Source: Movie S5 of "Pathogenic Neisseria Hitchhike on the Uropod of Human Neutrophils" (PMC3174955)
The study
The authors mix piliated pathogenic Neisseria with freshly isolated human neutrophils (PMNs), on glass or on epithelial cells, and use live imaging, electron microscopy and bacterial mutants to study how they interact. A crawling PMN is polarized, with a pseudopod at the front and a uropod at the rear.

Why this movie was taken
It is one of the live recordings made with an epithelial layer present. Wild-type N. meningitidis FAM20 were allowed to form microcolonies (clusters of bacteria) and adhere to FaDu human pharyngeal epithelial cells. PMNs from donor blood were then added, after one hour according to the caption or 90 min according to the methods. Single-panel, unstained DIC (transmitted light), 63x objective, one frame every 5 s; the printed clock (min:s) runs from 00:00 to 19:55. No scale bar is given, and no cell type is labelled in the frames.

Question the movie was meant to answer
How do PMNs and bacterial microcolonies on epithelial cells behave when they meet, and what happens to the position of each over time?

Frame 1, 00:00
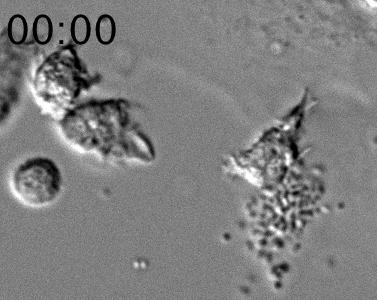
Three partners share this field: human neutrophils, a meningococcal microcolony and the flat FaDu epithelial layer, which shows little beyond faint edges and granular cytoplasm. Meningococci are known to hold together in microcolonies and grip host cells through retractile type IV pili, which DIC cannot resolve. Neutrophils normally sense bacterial products such as formyl peptides, push a pseudopod forward by actin polymerisation, contract the uropod with myosin II, and engulf what they reach. The experiment asks whether that hunt simply consumes a piliated colony stuck to epithelium, or whether contact moves one or both partners.

Contact already exists at time zero. A granular, angular cell, probably a neutrophil, lies with its broad side against a colony of many distinguishable cocci, while a tapered, spiky process points away from them. That process could be a uropod with retraction fibres, which would put the front at the bacteria, but one frame cannot give direction. The colony thins into scattered cocci on its far side, so it is not compact everywhere. Away from it, two irregular, ruffled cells, probably also neutrophils, touch each other, and a smooth round cell nearby looks unspread, perhaps a neutrophil not yet activated or attached. Uptake cannot be judged yet.

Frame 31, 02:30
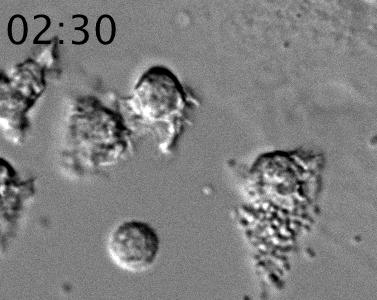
The neutrophil at the colony stays engaged but keeps remodelling its edge, with no sustained run in either direction. Its tapered process withdraws by 00:25, a shorter spike appears by 00:50, and a domed body with a ruffled fringe follows. This cycling, probably actin protrusion and myosin contraction, makes a settled uropod less likely than I suggested.

By 02:30 its body has shifted roughly half a cell width toward the bacteria while the colony's far tip is near its starting place. The visible colony is shorter and its cocci look more tightly grouped. Pilus-driven compaction, the cell covering the near bacteria, or uptake could each do this; no phagosome is resolved.

The touching neutrophils separate: one crawls toward the colony's side of the field, then slows, trailing fibres beside its spread, ruffled neighbour. More neutrophils enter behind them, but chemotaxis is unproven. The smooth round cell travels steadily without changing shape, so it is probably unattached and drifting, not crawling.

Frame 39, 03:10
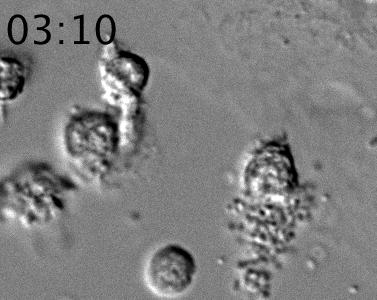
The neutrophil at the colony draws itself in while the meningococcal cluster loosens, so any tightening seen by 02:30 was temporary. The cell's ruffled side sheet withdraws by about 02:45, exposing cocci along its flank, and the body narrows into a dome with a spiky peak facing away from the bacteria. This looks like a uropod re-forming, probably by myosin contraction, but the body gains little ground. Between 03:05 and 03:10, the colony thins near its far end, setting a small terminal group partly apart as its tip extends to the edge of the field. Pushing by the cell, or pili releasing and regripping, could stretch it this way. No uptake is resolved.

The neutrophil that had crawled toward the colony's side now has body and process on opposite sides. The fingers it put out by 02:30 lengthen and thicken beside its neighbour while the body backs away from them. Because this process grew outward rather than being left behind, it is more likely a pseudopod than a dragged tail. The neighbour rounds up from its spread form while another ruffled cell advances behind it. Such individual reversals weaken the case for a steady chemotactic approach. The smooth round cell keeps drifting.

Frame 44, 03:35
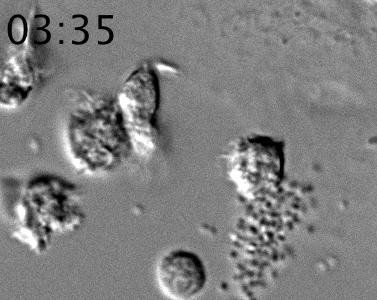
The meningococci stay attached beside the neutrophil while their arrangement loosens. The partly separated terminal group rejoins by 03:15, so that gap was not a lasting split. By 03:35 the cocci form a looser band, individually distinguishable up to the cell's flank, and the band's tip runs out of the field, so its full length can no longer be judged. Pilus bonds that break and re-form would allow such rearrangement, though flattening into one focal plane could exaggerate it. The neutrophil's long outer spike is gone by 03:25, fine spikes then appear along another side, and the body shifts sideways rather than deeper into the bacteria. Its polarity is still unstable, and no uptake is resolved.

The other neutrophil now advances into its thick process, which supports reading that process as its front. Its body slides back along its neighbour and elongates, while a thin process, probably a uropod fibre, swings at the opposite end. The neighbour grows new spikes; other neutrophils keep crawling in, one with a long trailing process, but none reaches the colony.

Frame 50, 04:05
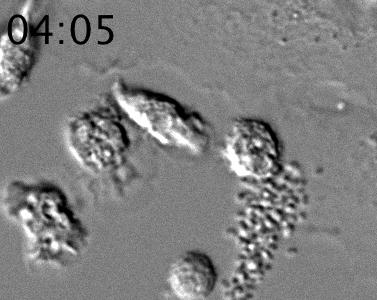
The neutrophil at the colony now edges away from the bacteria, about a third of a cell width, and the near end of the microcolony follows instead of being left behind. Cocci farther along the band stay in place, so the visible stretch lengthens and curves; the colony's tip lies outside the field, so nothing can be said about its far end. A few cocci that sat apart on its flank by 03:45 are back in it by 04:00. Adhesion to the neutrophil, with flexible pilus bonds between cocci, could pass on such a pull; retracting pili gripping the cell or epithelium are an alternative. No uptake is resolved.

The second neutrophil swings its front toward this pair. Its blurred leading process at 03:45 was probably raised above the epithelium; it reaches out sharply by 03:50, then broadens into a ruffled pseudopod while the tail stays near its neighbour. At 04:00 its tip appears to meet a spike from the colony-bound cell, but a gap separates them by 04:05. Attraction by bacterial products or neutrophil signals is plausible, but the bacteria remain uncontacted by this cell.

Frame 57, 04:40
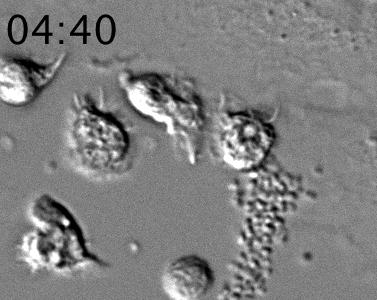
The colony-bound neutrophil and the microcolony keep their attachment while both shift slightly further along the same line. The cell rounds up and edges about another sixth of its width away from the bacteria, and the near cocci stay joined to it, now as a narrower neck that widens into the band. That fits adhesion transmitting a pull, though bacterial rearrangement could also narrow the neck. Fine spikes appear on its side facing away from the bacteria by 04:35, so its polarity remains unsettled. A round inclusion becomes clearer inside, but DIC cannot tell a vacuole or phagosome from a nuclear lobe.

The second neutrophil explores more than it advances. Its broad pseudopod breaks into ruffles by 04:15, reaches out as a forked, out-of-focus process near the colony-bound cell at 04:30, then becomes ruffled sheets and a long spike, while its rear end stays put. Probably, actin protrusions are failing to gain stable adhesion. Its neighbour spreads a thin lamella opposite a spiky end, then partly withdraws it; neither cell touches the colony.

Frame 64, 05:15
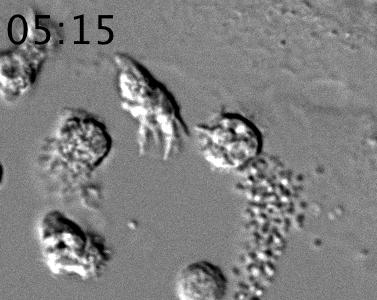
The colony-bound neutrophil now has a more recognisable polarity, with the meningococci attached toward its rear. Ruffled sheets form by 04:50 on the side facing the second neutrophil. By 05:15 that side carries a short spike, the edge nearest the bacteria is smooth, and the body has slid about a quarter of a cell width away from its 04:40 position. The near cocci stay joined at its trailing flank, but the band as a whole does not follow, so this step gives little support for towing. The band swells and narrows, with loose cocci along its outer flank, probably as pilus bonds rearrange. No uptake is resolved.

The second neutrophil rebuilds its front without advancing: a single process by 04:50, a thin veil at 05:00, then several fingers by 05:15, one nearly reaching its partner. Its neighbour replaces its spikes with a fringe on another side. The neutrophil below loses its tail by 05:00 and ruffles there instead, a polarity reversal that suggests local, unstable cues.

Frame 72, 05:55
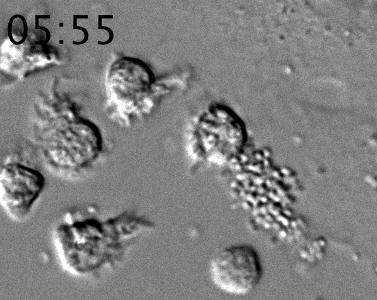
The meningococcal microcolony is now held mainly by its neutrophil rather than by the epithelium. Between 05:35 and 05:40 its far part swings sideways, while the near cocci stay on the cell's flank like a hinge. The colony turns largely as one body, so bonds between cocci hold although grip on FaDu cells along most of it must be weak or lost. The smooth round cell starts drifting the same way at that moment, so fluid flow probably supplies the push. By 05:55 the colony is compact, with a thinly joined terminal group. The neutrophil also gains about a quarter of a cell width away from its 05:15 position with the near cocci attached, which revives towing. No uptake is resolved.

The bound cell's spike appears to reach the second neutrophil at 05:30, but the two are apart by 05:50; the second rounds up, then extends a process in another direction. The neighbour's fringe spreads around it before shifting to the opposite side, another polarity reversal.

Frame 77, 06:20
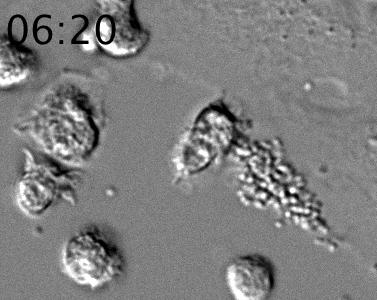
The colony-bound neutrophil now polarises more clearly, with the meningococci at its rear flank. A small process appears at 06:00 on the side away from most of the attached cocci, broadens into a spiky sheet by 06:10, and the round body pours into it, elongating across the colony's axis by 06:20. The opposite end narrows and carries short spikes, like a uropod, and the near cocci stay joined there. The body gains perhaps a third of a cell width, but the far bacteria do not follow; the loose terminal group thins into a tapered tail instead. The colony is therefore being reshaped more than towed. The body's two rounded compartments could be nuclear lobes or vacuoles; no uptake is resolved.

The second neutrophil withdraws its process by 06:10 and leaves, moving over a cell width by 06:20. That is fast for crawling, so its grip is probably weak, yet it moves against the smooth cell's drift, so shared flow alone cannot explain it. The neutrophil below also retracts its process and rounds up, ruffled; neither has touched the bacteria.

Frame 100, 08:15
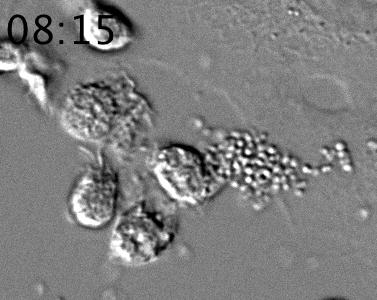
The colony and its neutrophil swivel around a broadened contact, and this shifts them relative to each other more than it carries the bacteria. By 06:40 the cell rounds up, and its narrow joint to the cocci becomes a broad contact by 07:00 as the whole colony pivots behind it. Between 06:40 and 07:55 the cell body then advances by roughly a third to half a cell width. The main bacterial mass moves only about a tenth of a cell width, and not in the same direction, so the tow is weak: adhesion holds, but the colony mostly hinges. The pivot does not match the smooth cell's drift, so simple flow explains it poorly; pilus retraction could help. The cocci later spread apart, and a far group pulls away by 07:55, then remains linked by a thin chain at 08:15. No uptake is resolved.

The second neutrophil does not return; it stays beyond the spread neighbour. A different neutrophil, which had entered on the side opposite the colony, crawls in, touches the lower cell at 07:55 and extends a fine process that appears to reach the bound cell at 08:00. The lower cell polarises and turns toward the pair, while the neighbour rounds up, then respreads toward them. This convergence strengthens the case for attraction, perhaps by bacterial peptides or neutrophil-released LTB4, but none of the three visibly touches the bacteria.

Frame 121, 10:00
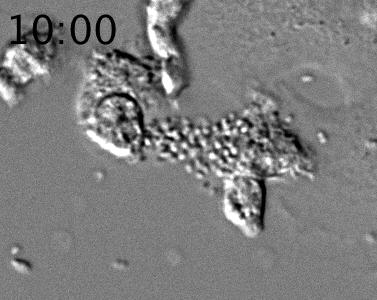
A second neutrophil now reaches the meningococcal colony, so the bacteria become the shared target of a small cluster. The lower cell flattens against the bound neutrophil by 08:50, pushes a process along the colony's flank by 09:10, broadens its contact at 09:25, then pulls back into spikes by 09:40 but stays beside the cocci. The neighbour also joins the bound cell by a fine bridge, then direct contact, and by 09:50 the newcomer beside them holds the lower cell by a thin tether. This strengthens the case for local recruitment, though bacterial peptides and neutrophil LTB4 cannot be separated.

The microcolony stays cohesive: its distant chain rejoins by 08:50, probably through pilus retraction, before the edge loosens again.

The next change is not one the cells can be seen to make. From 09:40 to 09:55 the group alters gradually, but between 09:55 and 10:00 neutrophils, cocci, floating particles and even the fine epithelial texture all change at once. The recording was therefore probably interrupted there, for an unknown time despite the continuous clock. At 10:00 a band of cocci runs from a rounded neutrophil, perhaps the original bound cell, to a ruffled sheet and a tapered body at the other end. How this stretched arrangement arose was not recorded. Cocci lie against or beneath the sheet; engulfment is not resolved.

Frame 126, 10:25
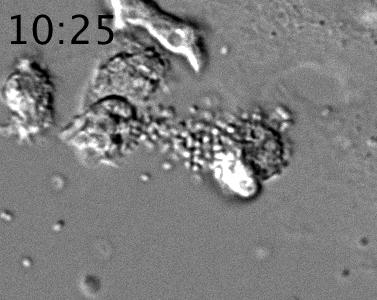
The two ends of the meningococcal band now behave differently, although both stay in neutrophil contact. At the far end, the ruffled sheet rounds into a domed body by 10:05, and the tapered body then shortens until it sits against the cocci, thick and refractile, by 10:15. The shortening looks like rapid contraction, probably myosin-driven. A clear border persists between dome and refractile body, and each changes shape on its own, so these are probably two neutrophils lying against each other.

At the other end, the rounded neutrophil spreads ruffles and spikes away from the bacteria from 10:10, keeping the cocci at its rear. I take it to be the original bound cell, but its identity was not followed into this arrangement. It gains little ground, and the bacterial bridge loosens without breaking, so flexible pilus bonds probably accommodate the strain. The spread cell beside it gathers into a rounder body.

An elongated newcomer swings its tip away from the group instead of joining, while another ruffled neutrophil approaches. Uptake remains unresolved; cocci overlap the refractile body.

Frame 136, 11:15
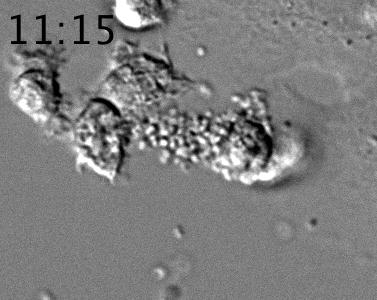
The two far-end neutrophils rearrange around each other while the meningococci stay on their inner side. From 10:40 the refractile cell rides over or against the dome, and by 11:00 it has reached round the dome's outer side, where it spreads as a blurred crescent that widens by 11:15. The crescent stays continuous with the bright body along the lower edge, so it is probably that second cell's own actin-driven sheet, raised above the epithelium. The dome itself puts out a brief spike on the same outer side between 10:40 and 10:55. Both protrude away from the bacteria, yet neither carries them off.

The colony resists separation: the thin bridge at 10:35 fills with cocci, and the far end shifts slightly back toward the near end. Pilus retraction could pull cocci together, though cell movement may contribute. Cocci overlie the dome, and a small group projects from its flank, so uptake remains unresolved.

The bound neutrophil at the near end rounds up, then extends a spiky end across the colony's axis, narrowing its bacterial contact; its spread neighbour now also borders the cocci. Another neutrophil sends a process that appears to reach the bound cell by 11:15, extending recruitment, while the elongated newcomer retracts and rounds up.

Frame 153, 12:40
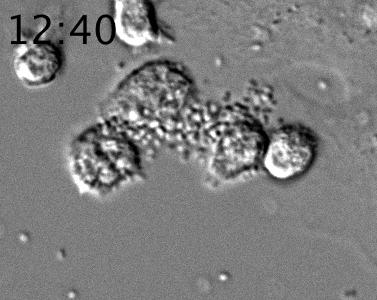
The meningococcal colony is now shared by three neutrophils rather than stretched between its two ends. The spread neighbour widens along the bridge after about 12:00, and by 12:40 it is a broad dome with cocci along and apparently over its inner side. Its smooth outer edge faces away, so it may be polarising with the bacteria at its rear. The bridge now curves around it without breaking, which fits flexible pilus bonds, while the outlying group beyond the far dome loosens. Cocci overlapping these cells could lie above, below or inside them, so uptake remains unresolved.

At the far end, the crescent draws together into a body with a clear crease against the dome by 11:45 and is a distinct round cell by 12:40. That confirms a second neutrophil beside the colony-bound one, attached mainly to its fellow rather than to the bacteria.

Recruitment is reversible: the neutrophil touching the original bound cell withdraws by 11:45 and rounds up, and another loses its fine bridge to the neighbour by 12:00. The bound cell ruffles and spreads but barely moves, so nothing is being towed.

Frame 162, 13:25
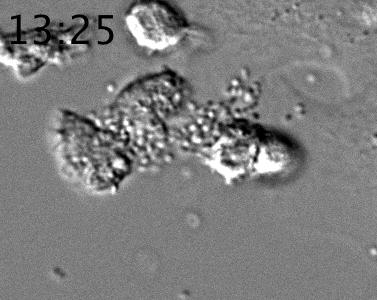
The meningococcal colony is being parted between neutrophils moving in different directions. The original bound cell puts out spikes on its outer side by 12:50, then spreads there into a fan-shaped front, advancing about a quarter of a cell width by 13:25 with cocci at its rear. This is the clearest bacteria-at-the-rear polarity so far. Cocci shift from the bridge toward the space between it and the narrowing neighbour, and by 13:20 the bridge opens into a thin gap. By 13:25 only a narrow, uncertain link remains. Traction by the neutrophils probably strains the pilus bonds, though contraction at the far end could contribute.

There, the colony-bound cell withdraws its outer sheet and rounds up, while its companion extends and retracts a spike of its own, then presses close. A border persists, favouring two cells. Outlying cocci scatter, then partly regroup; uptake is unresolved.

Recruitment stays reversible: the neutrophil above reaches toward the neighbour until 12:55, then rounds up, while another spreads and crawls away.

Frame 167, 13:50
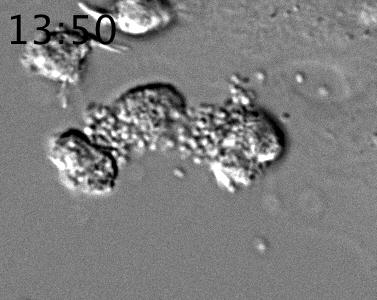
The meningococcal colony rejoins instead of splitting. A clear gap separates its halves at 13:30, but cocci refill it below the neighbour's dome by 13:45. Meanwhile the far-end neutrophils shift about a third of a cell width inward, so pilus retraction pulling the halves together is plausible, although cell movement could also close the gap. The outlying cocci gather into a narrow stalk, and the border between those two cells disappears beneath or among bacteria.

The original bound cell does not convert its fan into travel: it withdraws the fan and rounds up by 13:40, its outer edge gaining no ground. A smooth margin now faces the cocci, most of which lie outside it, which argues against bulk uptake there. The neighbour also rounds up, exposing cocci.

The neutrophil above reaches toward the dome at 13:35, then retracts and moves away. The one I described as crawling away has turned back, extending a thin process toward the colony by 13:50, which again suggests local attraction.

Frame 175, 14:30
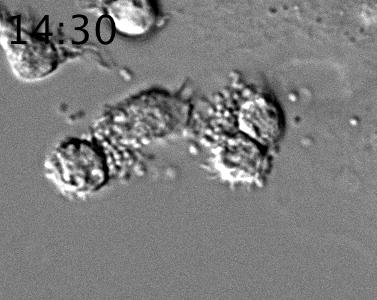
The rejoining at 13:50 proves temporary: the neighbour neutrophil now occupies most of the bridge between two meningococcal groups. Cocci below its dome give way to a faint sheet by 13:55, and by 14:25 it elongates toward the far-end cells, raising spikes. Most exposed cocci beside it now lie at its opposite end, next to the original bound cell. Actin-driven spreading probably displaces or covers the bridge, although cocci could be hidden above or beneath it.

At the far end, the border between two cells returns by 14:05, supporting two neutrophils. The lower ruffles outward, and the upper emerges clearly by 14:25 as overlying cocci shift to its inner side. Many were therefore probably outside it, though limited uptake remains possible. The stalk merges into a looser fan, while small detached particles, probably cocci, drift nearby.

The original bound cell stays rounded, spiky opposite the cocci. The approaching neutrophil withdraws its process by 14:05 and crawls away, smooth front first, dragging branching fibres, so its attraction did not persist.

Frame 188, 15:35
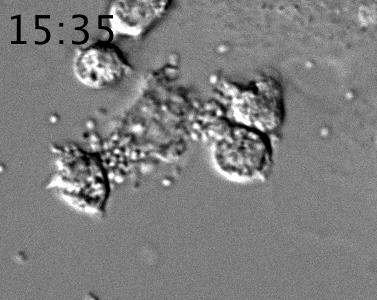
The middle neutrophil flattens across the place where the meningococcal bridge lay, so a thin cell now spans the space between two bacterial groups. Its domed edge fades by 15:15, and by 15:35 it is a broad sheet with a process on the side away from the cocci. This probably reflects actin-driven spreading. Its surface is granular, but the grain is about half as contrasted and half as dense as the cocci on either side, so much of it is probably neutrophil granules. A few cocci may lie above, below or inside the cell; DIC cannot say, and a continuous bacterial bridge is not shown.

At the far end, the lower neutrophil rounds up with a smooth margin, while the upper spreads ruffles toward its cocci. The exposed bacterial fan shrinks there; covering, movement toward the middle cell, detachment or uptake could explain this. The original bound cell grows spikes opposite the bacteria and becomes crescent-like, yet barely advances, so its rearward cocci are not being towed.

The neutrophil I described as crawling away reverses, forming a front toward the group and a spiky tail behind by 15:15, then rounds up just short of the bacteria. Its attraction may have lapsed only temporarily.

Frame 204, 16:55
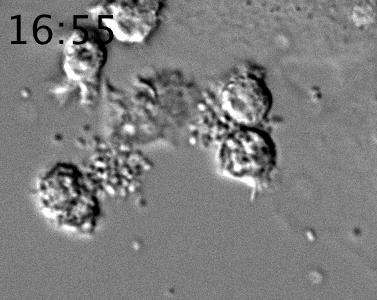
The meningococcal colony parts again, with the near bacteria staying on the original bound neutrophil. The near cocci still meet the middle cell's edge through 16:15, then by 16:30 they form a distinct cluster. That neutrophil raises outward spikes by 16:15 and gains about a third of a cell width by 16:55; its cocci shift less, in a broadly similar direction. This revives short-range towing, probably through adhesion straining the weak link to the middle cell.

The middle neutrophil stays exceptionally flat and few distinct cocci are visible across it, which again favours granules as the source of most of its texture.

At the far end, the upper neutrophil's retreat re-exposes many cocci by 16:15, favouring temporary covering over large-scale uptake at 15:35. The lower cell grows, then shortens, a spiky tail facing away from the bacteria.

The visiting neutrophil touches the middle cell by 15:50, withdraws, presses broadly against it by 16:30, then retreats by 16:55, leaving forked processes toward the group. Attraction recurs, but stable attachment does not follow.

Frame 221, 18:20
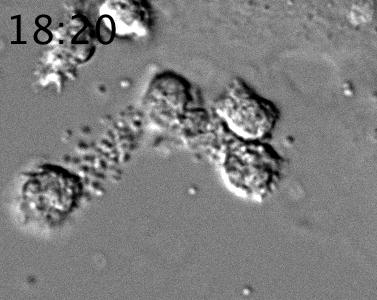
The meningococcal cluster behind the original bound neutrophil is drawn into a band rather than carried whole. From about 17:25 that cell drifts roughly a third of a cell width outward, with a blurred outer fringe by 18:20, probably a lifted pseudopod. The near cocci stay at its rear, while the other end moves the opposite way, reaching the middle neutrophil's border. The band is about half again longer yet unbroken, so towing acts more as stretch than transport. Adhesion at both ends with flexible pilus bonds would explain this; active bacterial rearrangement is an alternative.

The middle neutrophil abandons its sheet, contracting into a dome between 17:50 and 18:05, which probably helps draw that end in. Granular material beside it, toward the far-end pair, could be cocci or part of the cell, so uptake remains unresolved.

At the far end, the lower neutrophil withdraws its spiky tail while the upper becomes angular. The visiting neutrophil repeatedly changes shape but makes no visible new contact with the group; small particles nearby may be detached cocci.

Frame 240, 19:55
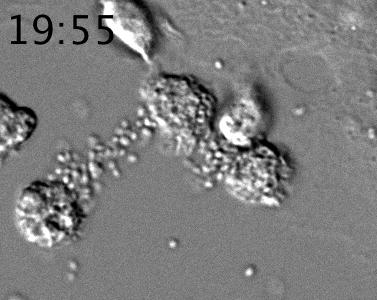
The meningococcal band stretched behind the original bound neutrophil snaps, then is bridged again. Its middle thins by 18:50 and gives way just after 19:00. By 19:10 a compact fan of cocci remains on that neutrophil and a small group on the middle cell. Shortening on the bound side suggests released tension, perhaps helped by pilus retraction. Focus is lost at 19:30 and settles on a lower plane by 19:35, so the faint cocci then seen in part of the gap may only have come into view. A clear break still remains at 19:45, however, and by 19:50, with focus steady, a thin chain closes it and reaches the middle cell, probably through renewed pilus contacts. The bound cell moves outward by only about a quarter of its width, so the colony is stretched more than transported.

The middle neutrophil ruffles and spreads from 19:10. Distinct cocci separate it from the far-end pair by 18:35, so much of the granular material at 18:20 was probably bacterial. The upper cell of the pair rounds up and rises over its partner: it alone is sharp at 19:30 when its neighbours blur, and it blurs once focus drops.

One neutrophil above spreads toward the middle cell by 19:40, then narrows to a tether-like tip; another moves away. Many cocci remain visibly outside cells, arguing against wholesale clearance, but limited uptake remains possible.

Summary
Neutrophils and a piliated meningococcal microcolony act here as mechanically coupled partners on a largely still FaDu layer. One neutrophil already touches the colony at 00:00. Repeated repolarisation draws the cocci into a band by 04:40, and the colony swings sideways at 05:35–05:40, probably pushed by flow, so its grip on the epithelium must be weak. Between 06:40 and 07:55 the neutrophil advances a third to half a cell width while the main bacterial mass pivots and moves only about a tenth as far as a cell is wide.

More neutrophils arrive from 08:50. Between 09:55 and 10:00 the whole field changes at once, so the recording was probably interrupted there; later times and cell identities cannot be tied securely to the first half. After it, the colony is strung between cells, and at least three share it by 12:40. It parts at 13:30, rejoins by 13:45, and by 15:35 a flattened neutrophil spans the bridge. The near cocci separate by 16:30, stretch by 18:20, snap just after 19:00 and relink thinly by 19:50. Flexible, renewable pilus bonds would explain this, though pili are not visible. Many cocci remain outside cells; limited uptake cannot be excluded.

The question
The movie answers this partly. After contact, neutrophils stay attached to the microcolony, often with the cocci at their rear, and shift, stretch and divide it rather than clearing it wholesale. Net towing is short and weak: near cocci follow the neutrophil at 03:35–04:40 and 16:15–16:55, but at 06:40–07:55 the colony mainly hinges. Stretching and parting show at 13:30 and 18:20–19:10. By 19:55 the bacteria lie across several cell widths between separated neutrophils, whereas at 00:00 they formed one patch beside one cell. Part of that change comes from the flow-like swing at 05:35–05:40, and part happened during the probable break and was not seen. In the companion recording of one neutrophil on an attached microcolony (Movie S4), the pair stays close to one place for ten minutes, which suggests that attachment alone does not guarantee transport. One unlabelled recording cannot show whether pili are required, whether towing is typical, or how many bacteria were engulfed.

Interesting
1. The microcolony behaves like a self-healing, viscoelastic material, stretching, parting and relinking (13:30–13:45, 19:00–19:50). I am fairly confident of the behaviour, although a focus change at 19:30–19:35 clouds the start of the last relinking, and less sure of pilus bonding as its cause. Gonococci in fusing microcolonies are known to rearrange, and a mutant with an attenuated retraction motor forms microcolonies only partly (PMC5142622); meningococcal dispersal needs PilT retraction (PMC8445170). Labelled bacteria, retraction-deficient and retraction-weakened *pilT* mutants and micropipette pulling would test this.

2. Cocci often sit opposite the neutrophil's protrusive side (05:15, 13:25, 16:15). Actin flow might sweep adherent bacteria to the uropod, favouring transport over engulfment, or bound bacteria might set polarity. My confidence is moderate, because polarity was unstable. Actin and uropod reporters, myosin inhibition, non-piliated mutants and inside/outside staining would help.

3. Recruitment is reversible: neutrophils approach, touch and leave (11:45, 15:50–16:55). Competing signals or weak adhesion could explain this; so could random crawling. I am confident of the reversals, not of attraction. Tracking cells around colonies and sham targets, with formyl-peptide or LTB4 receptor blockade, would separate these possibilities.

